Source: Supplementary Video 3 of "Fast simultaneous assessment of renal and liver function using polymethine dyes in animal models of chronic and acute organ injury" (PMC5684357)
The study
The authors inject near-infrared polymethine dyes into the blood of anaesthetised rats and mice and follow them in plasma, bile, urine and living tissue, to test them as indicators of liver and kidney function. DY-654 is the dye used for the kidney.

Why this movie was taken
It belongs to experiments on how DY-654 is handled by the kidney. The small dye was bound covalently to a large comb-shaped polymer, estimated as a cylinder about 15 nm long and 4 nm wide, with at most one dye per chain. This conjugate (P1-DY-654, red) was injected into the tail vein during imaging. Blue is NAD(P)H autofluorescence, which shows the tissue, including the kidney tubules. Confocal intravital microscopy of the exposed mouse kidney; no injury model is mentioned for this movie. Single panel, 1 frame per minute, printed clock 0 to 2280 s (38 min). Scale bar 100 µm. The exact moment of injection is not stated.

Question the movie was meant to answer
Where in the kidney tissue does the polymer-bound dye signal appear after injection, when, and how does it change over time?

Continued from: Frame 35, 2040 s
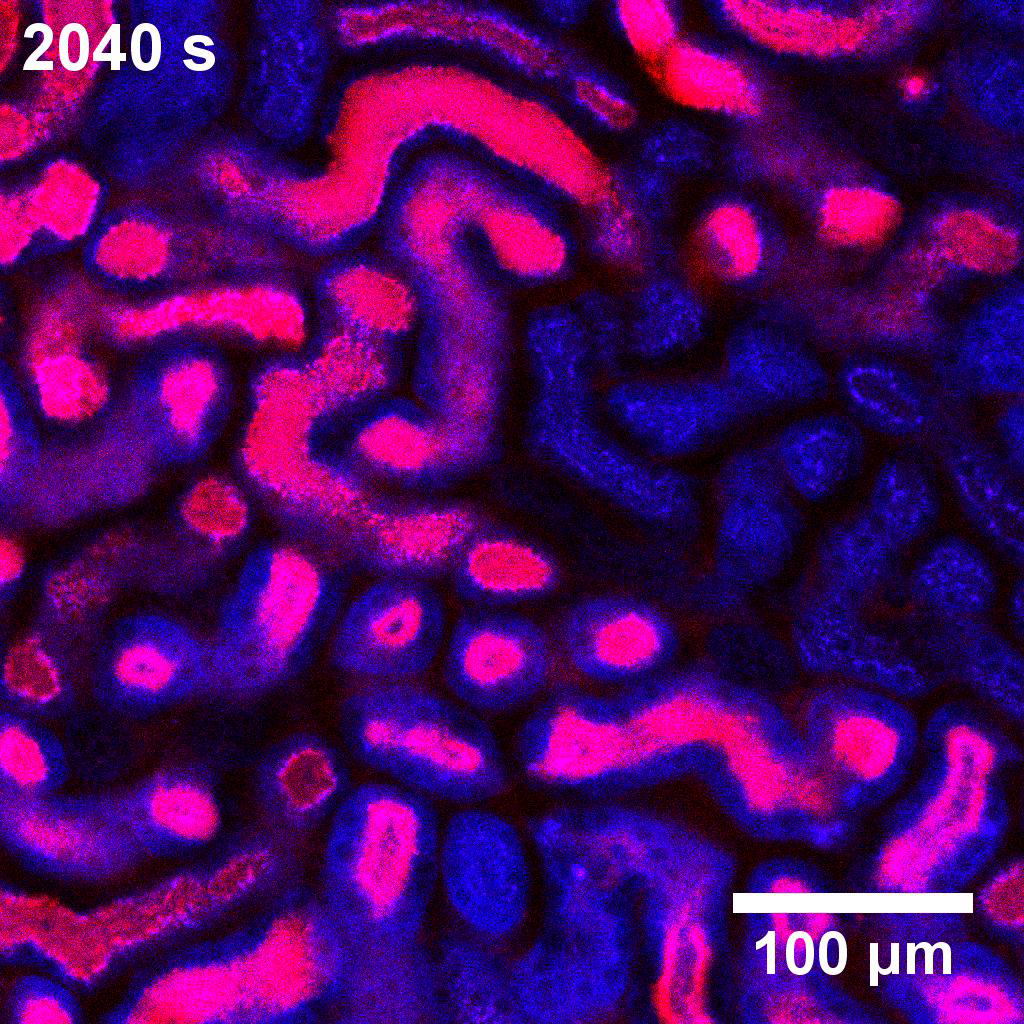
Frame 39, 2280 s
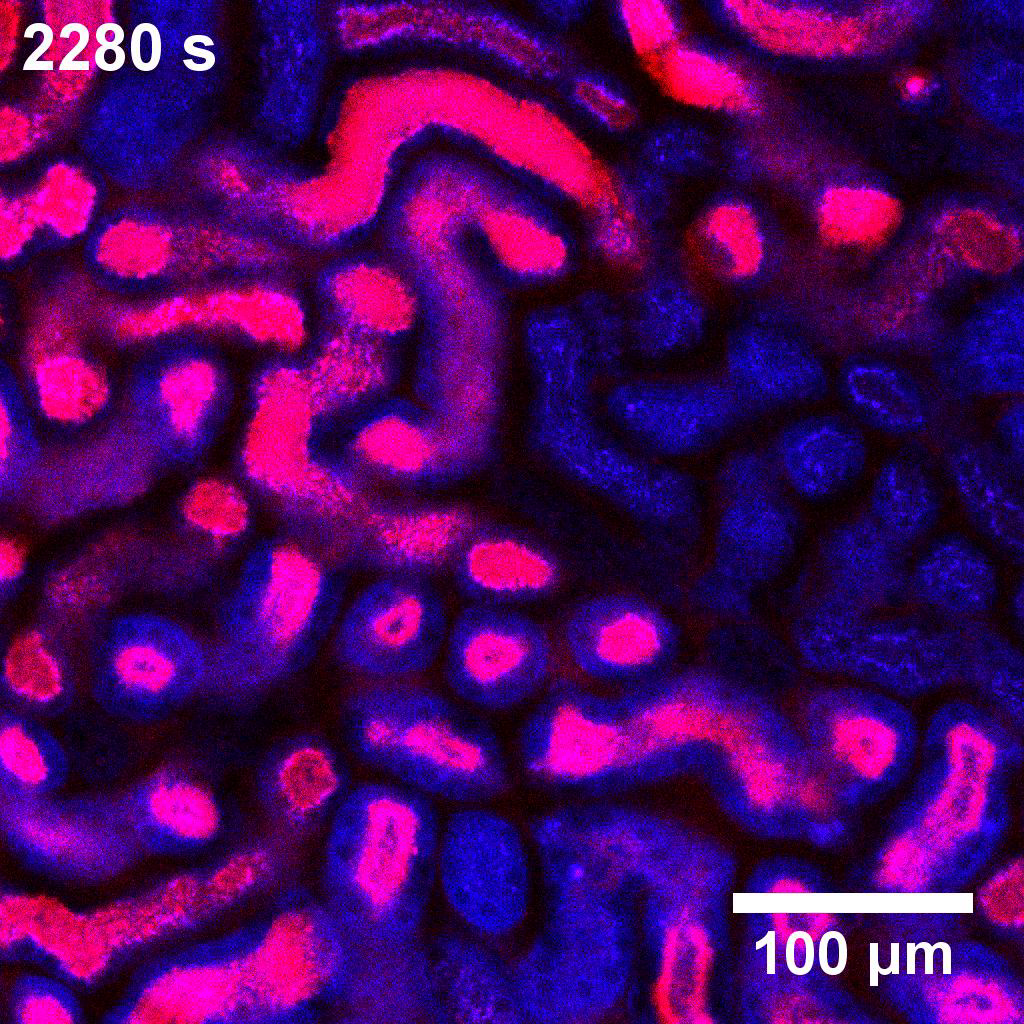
The kidney no longer sends a clear new front of P1-DY-654 through these tubules, but the labelled fluid is still redistributing. At lower left, the wide lumens that carried dilute conjugate strengthen gradually, both along a branching-looking tubule and in nearby round cross-sections. Since intertubular signal stays close to tissue background, water reabsorption or slow inflow of labelled filtrate probably concentrates the dye there. The right-edge lumen keeps its moderate label or gains slightly. The starting limb of the upper-right bolus instead dims further while its far limb stays bright, which fits onward transport, and parts of the lower-right convoluted tubules weaken too.

In several narrow tubules, label persists as a thick band around a dimmer centre, and in the widening-signal lumens it outlines the border with a thin bright rim. Conjugate held in the brush border or apical cytoplasm would look like this as luminal fluid clears, so lumen narrowing is not the only explanation for the contracted label; only finer resolution could settle it.

The granular cluster remains unlabelled at 38 min. Across the movie, filtration and tubular transit explain most of the signal, with limited apical uptake still possible.

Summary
P1-DY-654 stays in the blood far longer than a small dye and enters the cortical nephrons gradually, each on its own schedule. At 0 s the tubules show only NAD(P)H, but the dye channel is blank and the image is evidently the same scan as at 60 s, so there is no independent baseline. By 60 s the conjugate lies between tubules, mostly in peritubular capillaries, and faintly in two open lumens. The vessels lose about a third of their signal by 300 s, change little to about 720 s, and approach tissue background by about 1800 s, partly through a focus shift. Individual tubules load from the centre between 60 and 600 s, with their basal walls largely unlabelled. At 660-720 s label moves around a bend in one long tubule, at 1020-1140 s a sharp front runs between the apical borders of another, and at 1740-1920 s a bolus passes through a V-shaped tubule. By 2280 s many lumens remain strongly labelled, and wide, previously dilute ones have strengthened since about 1100 s. Water reabsorption probably contributes. The focal plane also shifts, turning long profiles into round cross-sections, so some apparent filling or fading reflects which part of a tubule is sampled.

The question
Mostly answered for place and time. P1-DY-654 appears first between tubules and faintly in lumens (60 s), then strongly in the centres of successive tubules (180-600 s), and spreads to most nephrons in view by 1140-1740 s. It remains visible between tubules for well over 12 min, whereas free DY-654 left these spaces within about five minutes in the authors' control movie. Individual tubules brighten, fade or brighten again, and much label remains at 2280 s. The 660-720 s, 1020-1140 s and 1740-1920 s frames best support luminal delivery. The right-edge lumen peaks at 1740 s, loses about a third and then holds, so it did not clear. The movie does not separate capillary from interstitium, or lumen from brush border and apical cytoplasm. With no visible glomerulus, filtration is inferred, and tubular secretion further upstream is not excluded. Nor can it show whether polymer and dye stay joined.

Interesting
The granular tubule cluster at centre-right stays unlabelled to 2280 s, apart from a trace in one open lumen at about 300-780 s, although nearby capillaries carried conjugate. Its nephrons may filter poorly or may be segments that the label has not reached. The lack of strong label is clear but the cause is uncertain; a freely filtered small tracer given afterwards, with segment markers, would test this.

Flow differs greatly between tubules. Two fronts advance only about 40-55 µm per minute, roughly a hundred times slower than expected from single-nephron filtration of about 2-7 nl per minute in mice [PMC8210690, PMC9192459], while other tubules fill over 150-200 µm within one minute and open lumens can brighten and pale within 1-2 min. Late, one-by-one loading also occurs with free dye in the control movie, where one tubule fills over about 120 µm in 10 s, so staggering is not peculiar to the polymer. Anaesthesia or surgical exposure may slow some nephrons. I am confident of the speeds, less of the cause: progressive apical binding or focus drift could contribute. Faster volumetric imaging with blood-pressure and filtration measurements would help.

The long convoluted tubules and their S-shaped neighbour load in order (660-780 s), dim together by almost 40% (900-1080 s), and most of them brighten again. They may be one nephron flushed and refilled. My confidence is moderate; three-dimensional tracing would show whether they connect.

Several narrow tubules hold label as a band around a dimmer centre (about 1560-2280 s), some with nucleus-like spots, and wide lumens gain a bright rim. Brush-border retention or endocytosis is possible, though a narrow lumen could look similar. My confidence is low; high-resolution imaging with brush-border and endosome markers, or megalin-deficient mice, could distinguish these.

